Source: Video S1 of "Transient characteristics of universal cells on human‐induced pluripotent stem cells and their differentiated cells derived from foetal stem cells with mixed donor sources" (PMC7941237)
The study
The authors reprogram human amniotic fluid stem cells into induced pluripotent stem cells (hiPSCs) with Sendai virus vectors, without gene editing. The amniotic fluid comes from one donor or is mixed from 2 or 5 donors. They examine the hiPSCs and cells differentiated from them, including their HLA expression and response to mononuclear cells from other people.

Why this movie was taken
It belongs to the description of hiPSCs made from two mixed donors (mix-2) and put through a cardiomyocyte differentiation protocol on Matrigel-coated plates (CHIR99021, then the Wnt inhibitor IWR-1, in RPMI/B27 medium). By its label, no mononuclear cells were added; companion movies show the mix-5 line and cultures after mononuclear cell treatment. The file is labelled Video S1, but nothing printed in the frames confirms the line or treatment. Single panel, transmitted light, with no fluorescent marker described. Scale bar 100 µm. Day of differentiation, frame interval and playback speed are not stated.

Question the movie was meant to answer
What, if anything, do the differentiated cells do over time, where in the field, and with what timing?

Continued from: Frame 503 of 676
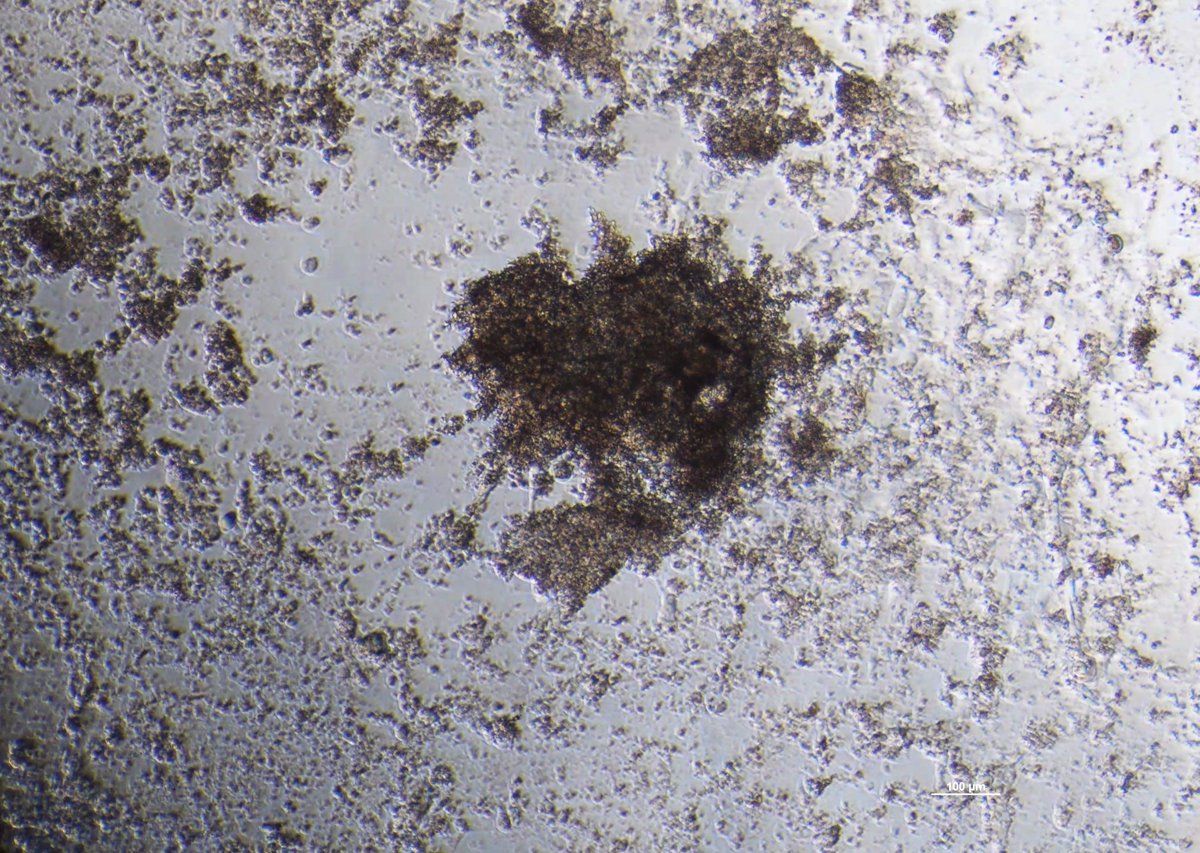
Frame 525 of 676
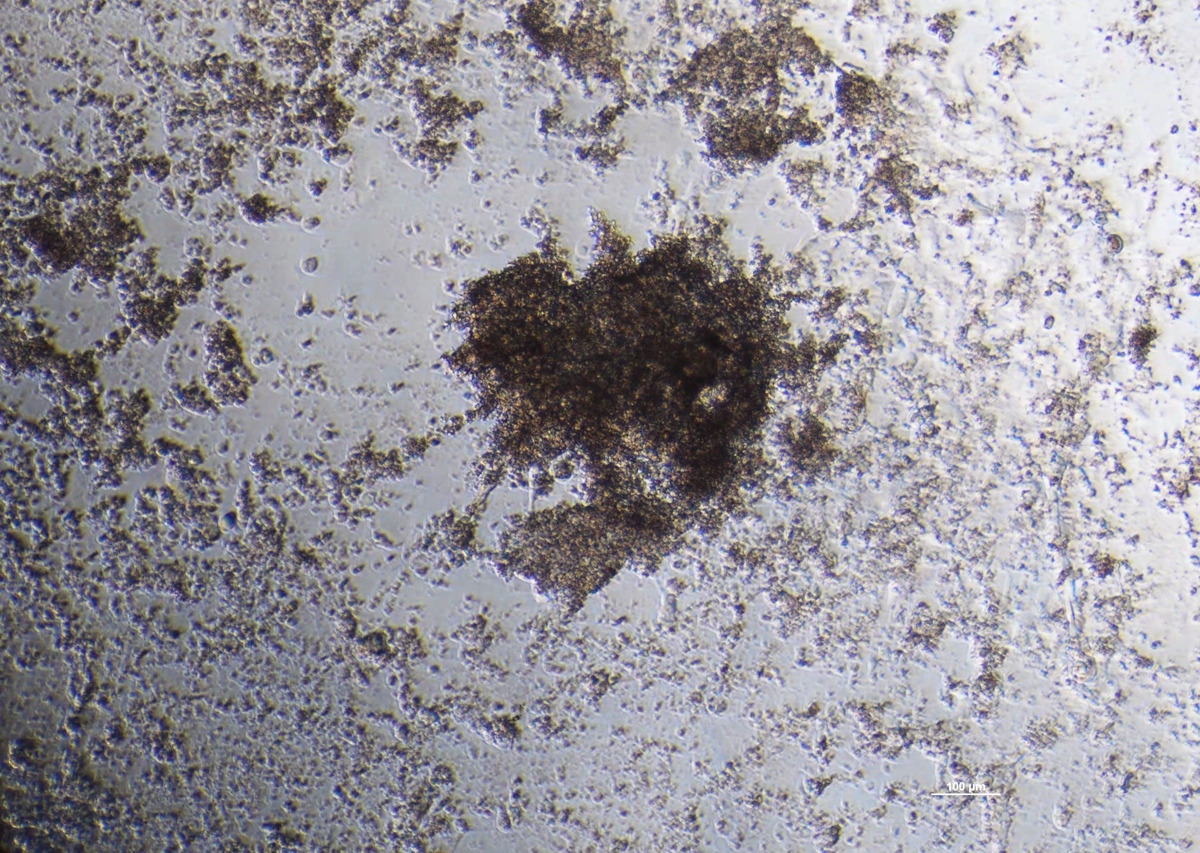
The aggregate rests after its eighth beat. Its margins settle by about half a micrometre and then stay still, as do the lobe, the outlying clumps and the bodies beyond the satellite clump.

The mass occupies the same area as it did at rest early in the recording, so the culture is neither spreading nor compacting on this timescale. The cycle is therefore a true return trip between a contracted and a relaxed state, which distinguishes muscle-like beating from cell migration or detachment. Slight changes of grain in still material are image noise and carry no mechanical meaning. Whether every cell in the dense tissue is contractile is unknown. Parts of the mass move less than its edges, which could mean passive or starved cells inside, or simply that a tissue shortening toward its middle moves least there.

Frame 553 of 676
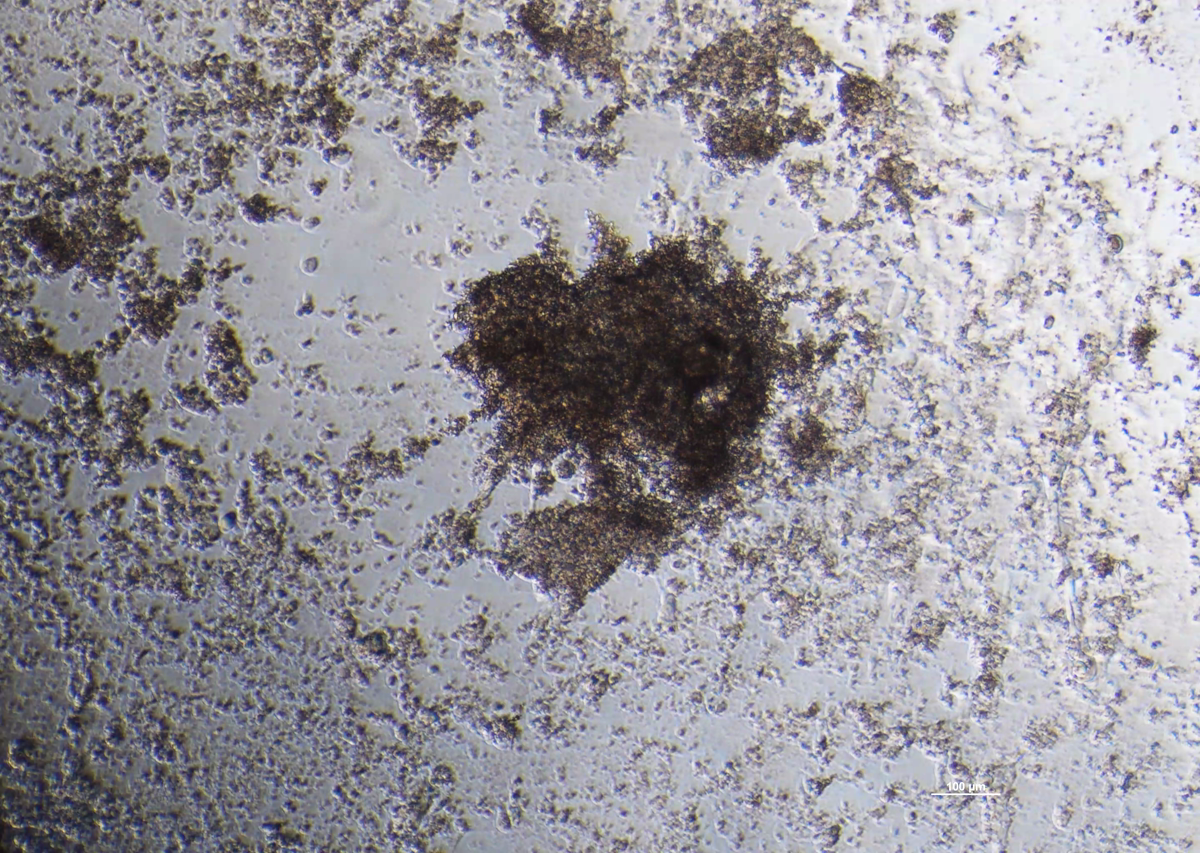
The aggregate rests until the last few frames and then contracts for the ninth time, about 66 frames after the eighth. Between frames 551 and 553 the thin spot shrinks by about a quarter as tissue closes around it. At the same moment the strand-side margin is drawn about 8 µm inward, and the spikes, the opposite margin and the lower lobe move inward by several micrometres. The outlying clumps shift too. The twitch beside the thin spot is therefore part of a contraction of the whole mass, and only the satellite clump and loose bodies stay still.

The rise looks more abrupt than in other beats. The margins had moved by less than 1 µm at frame 551 and are already near their furthest point at frame 553. A sudden, well-synchronised start is possible, but small early movements can be lost in video encoding, so the onset may be recorded late. The direction and size match earlier beats, as expected for the same coupled cells firing again.

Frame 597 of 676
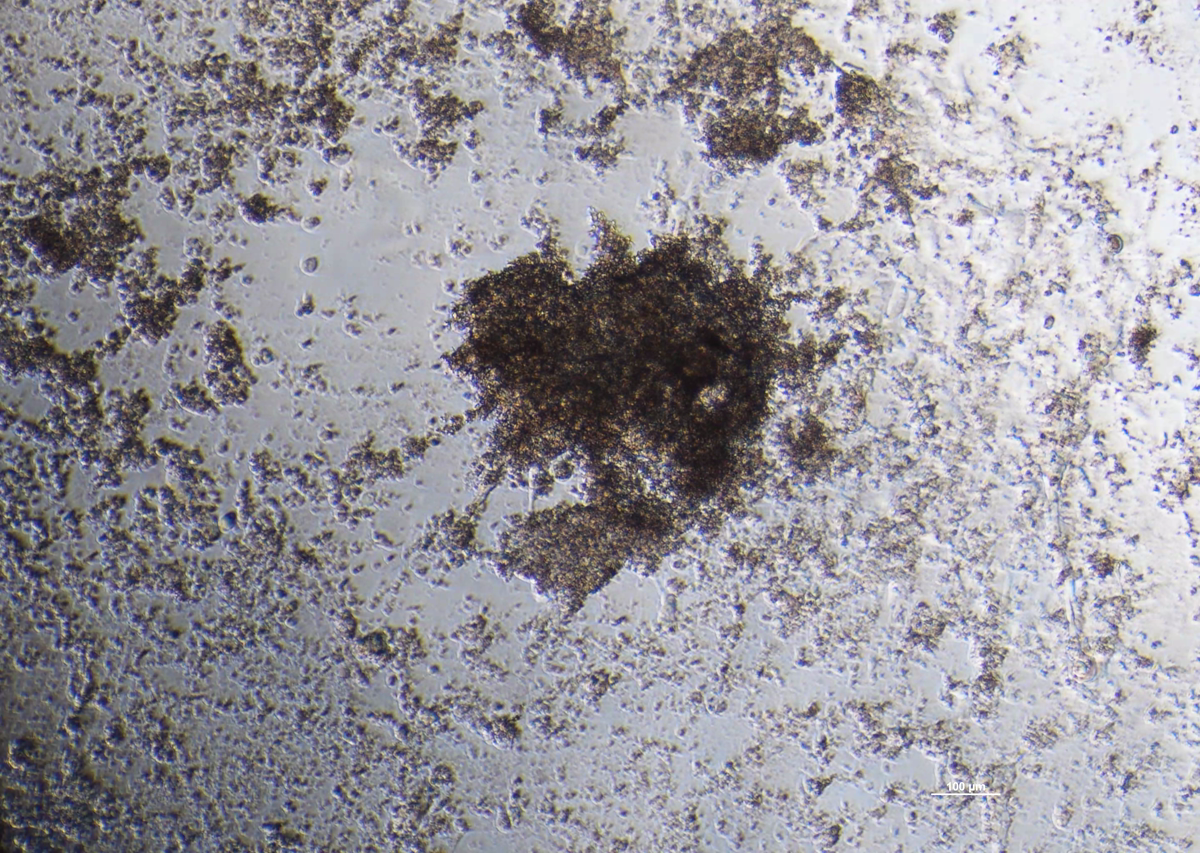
The aggregate relaxes from its ninth beat and then rests. Half of the inward movement is undone by about frame 557, and by frame 563 the margins are within about 1 µm of their resting place. The thin spot reopens over the same frames, and the spikes, lower lobe and outlying clumps return with it. After that nothing moves until the end of the interval.

This beat looks shorter than the others, about six frames at half height compared with eight to twelve, although it reaches the same peak. A shorter active state is possible if calcium is cleared faster. The more likely reason is that its first few frames were not recorded faithfully, because relaxation comes when the preceding rhythm would predict. In other iPSC-derived cardiomyocytes relaxation takes about 0.2 to 0.6 seconds (PMC3984432). The return here would be in or near that range at ordinary video rate, which is not stated.

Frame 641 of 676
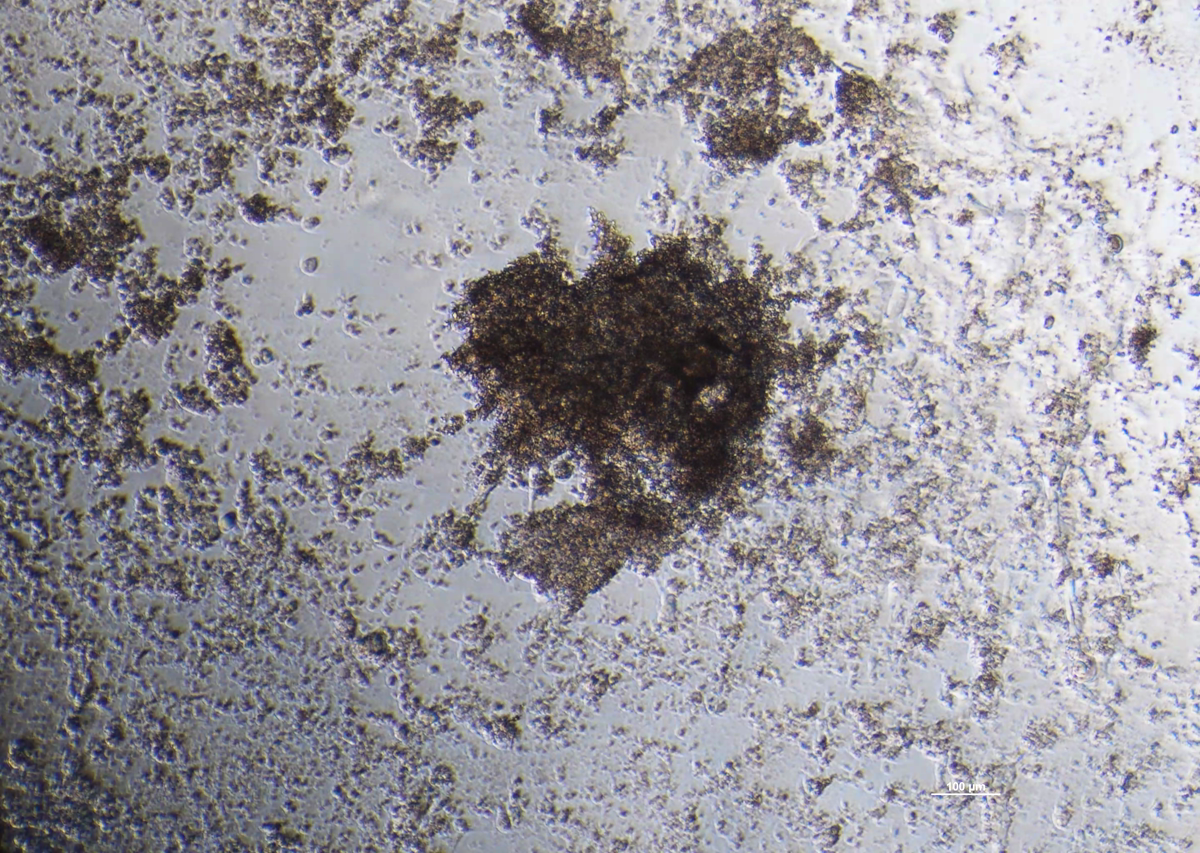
The aggregate beats a tenth time, about 60 frames after the ninth, and relaxes fully. Contraction appears at frame 613, holds near its peak of about 8 µm until roughly frame 621, and is half undone by about frame 622. The thin spot narrows and reopens with it. The spikes, both side margins and the lower lobe close toward the middle of the mass, and the satellite clump stays still.

Ten beats of nearly equal size, each involving the same parts in the same directions, make a rhythm well supported. The outlying clumps take part again, about two frames behind the margins. That lag fits a signal started in or near the main mass and passed outward, but the separate contributions of conduction, passive pull and video encoding cannot be divided here. Sarcomere shortening driven by periodic calcium release is the natural explanation. Cardiac identity itself would still need a marker such as troponin T.

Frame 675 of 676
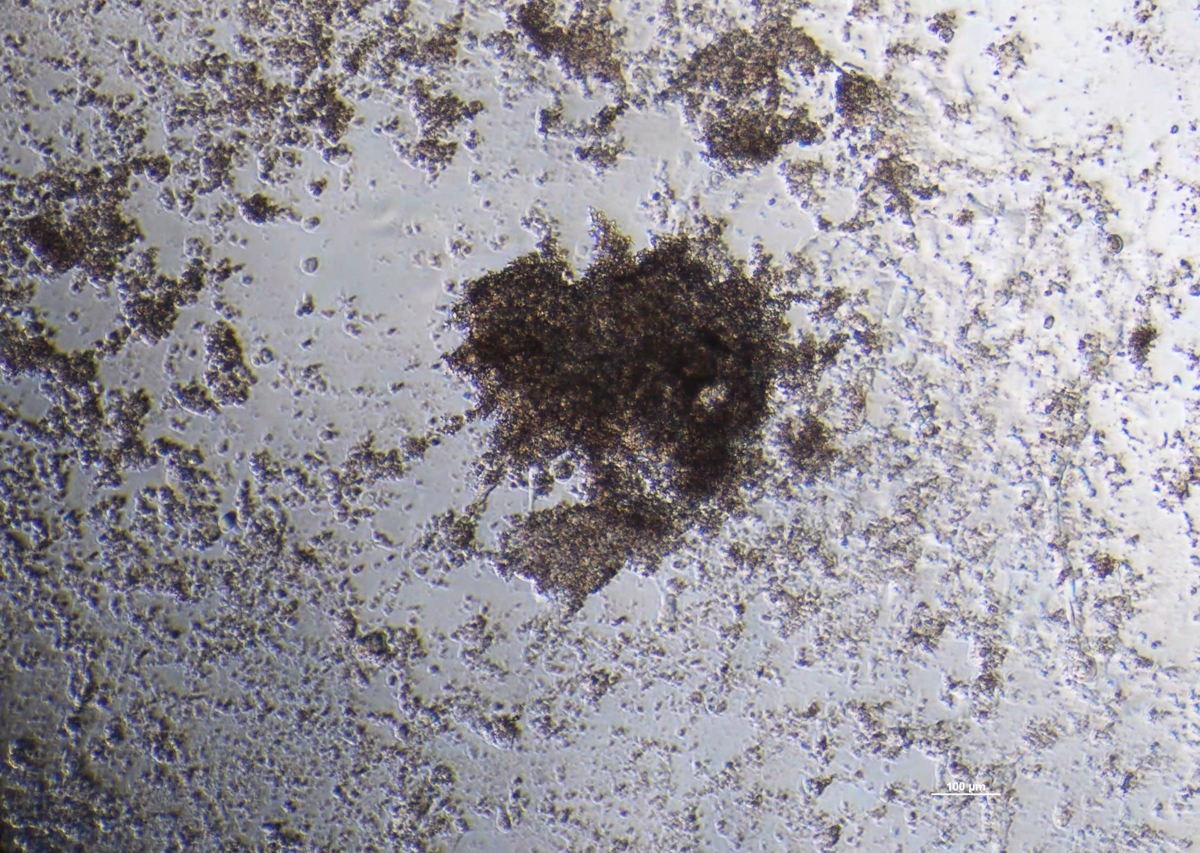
The aggregate ends the recording at rest, with all of its moving parts back in place and no movement above about a quarter of a micrometre. Its cells are probably relaxed, with calcium low and pacemaker currents carrying the membrane toward the next firing. At the spacing seen so far, the next beat would be due at about the time the recording stops.

This pause also tests the main artefact. The video encoding refreshes the whole image about every 60 frames, and one such refresh falls here, near frame 661. It alters grain across the field but moves no tissue, so it cannot be the source of the beats, which come on average every 63 frames and drift in and out of step with it.

Over the whole movie the culture shows ten spontaneous, coordinated contractions of the main mass, its lobe and a few outlying clumps. The cells' molecular identity, their true rate in seconds and the path that couples them remain untested.

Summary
The culture contains a spontaneously beating aggregate. In other iPSC-derived cardiomyocytes, pacemaker currents trigger calcium release, sarcomeres shorten, and calcium removal lets them relax. Here the mass contracts ten times, starting near frames 45, 109, 167, 233, 299, 363, 427, 485, 552 and 613. Each contraction lasts about 8 to 12 frames at half height (one is recorded as 6), and the tissue then returns to its resting position. Intervals are about 59 to 66 frames, so near two seconds if playback is 30 frames per second, which is not stated. Opposite margins close toward the middle: the margin beside the strand moves about 8 µm, the spikes, lobe and opposite margin about 3 to 5 µm, and the thin spot loses roughly a quarter of its area. Between beats the culture is still, and the aggregate neither compacts nor detaches.

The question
The differentiated cells contract rhythmically, about once every 63 frames, with nearly constant strength. The beat involves the whole main mass, its lower lobe, two clumps beyond the spiky margin that draw toward each other, and a small isolated clump about 350 µm from the mass. The satellite clump and loose bodies stay put, which rules out drift or stage movement. The video encoding refreshes every 60 frames, but those refreshes move no tissue and do not stay in step with the beats. The movie therefore answers clearly whether, where and in what rhythm the cells beat. Rate in seconds, cell identity and the mix-2 origin are not shown by the images. The companion mix-5 culture and the mix-2 culture filmed after mononuclear cells also beat, but unknown frame rates prevent a comparison of rates.

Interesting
First, separate clumps beat in step with the main mass, about two frames behind its margins. Neither outlying site moves simply toward the mass, so gap-junction coupling through a thin layer is more likely than passive pull. I am confident of the shared rhythm, less so of the delay, which is close to the sampling limit. Faster calcium or voltage mapping, then a gap-junction blocker or a cut between the clumps, would test this.

Second, the rhythm is slow but nearly regular, and no clump fires out of turn, suggesting one dominant pacemaker. I am confident of the regularity, not the true rate. Cooling slows such cells in other work (PMC10098744) and might do so here. Timed recordings at 37 °C, with ivabradine or isoproterenol, would test pacemaker control.

Third, the pull is uneven. The margin beside the strand moves two to three times farther than other edges, while the satellite clump next to the mass does not move at all. Attachment, or the share of cardiomyocytes, may differ across the tissue. I am confident of the difference but not its cause. Troponin T and viability staining, with traction force measurement, would separate these.

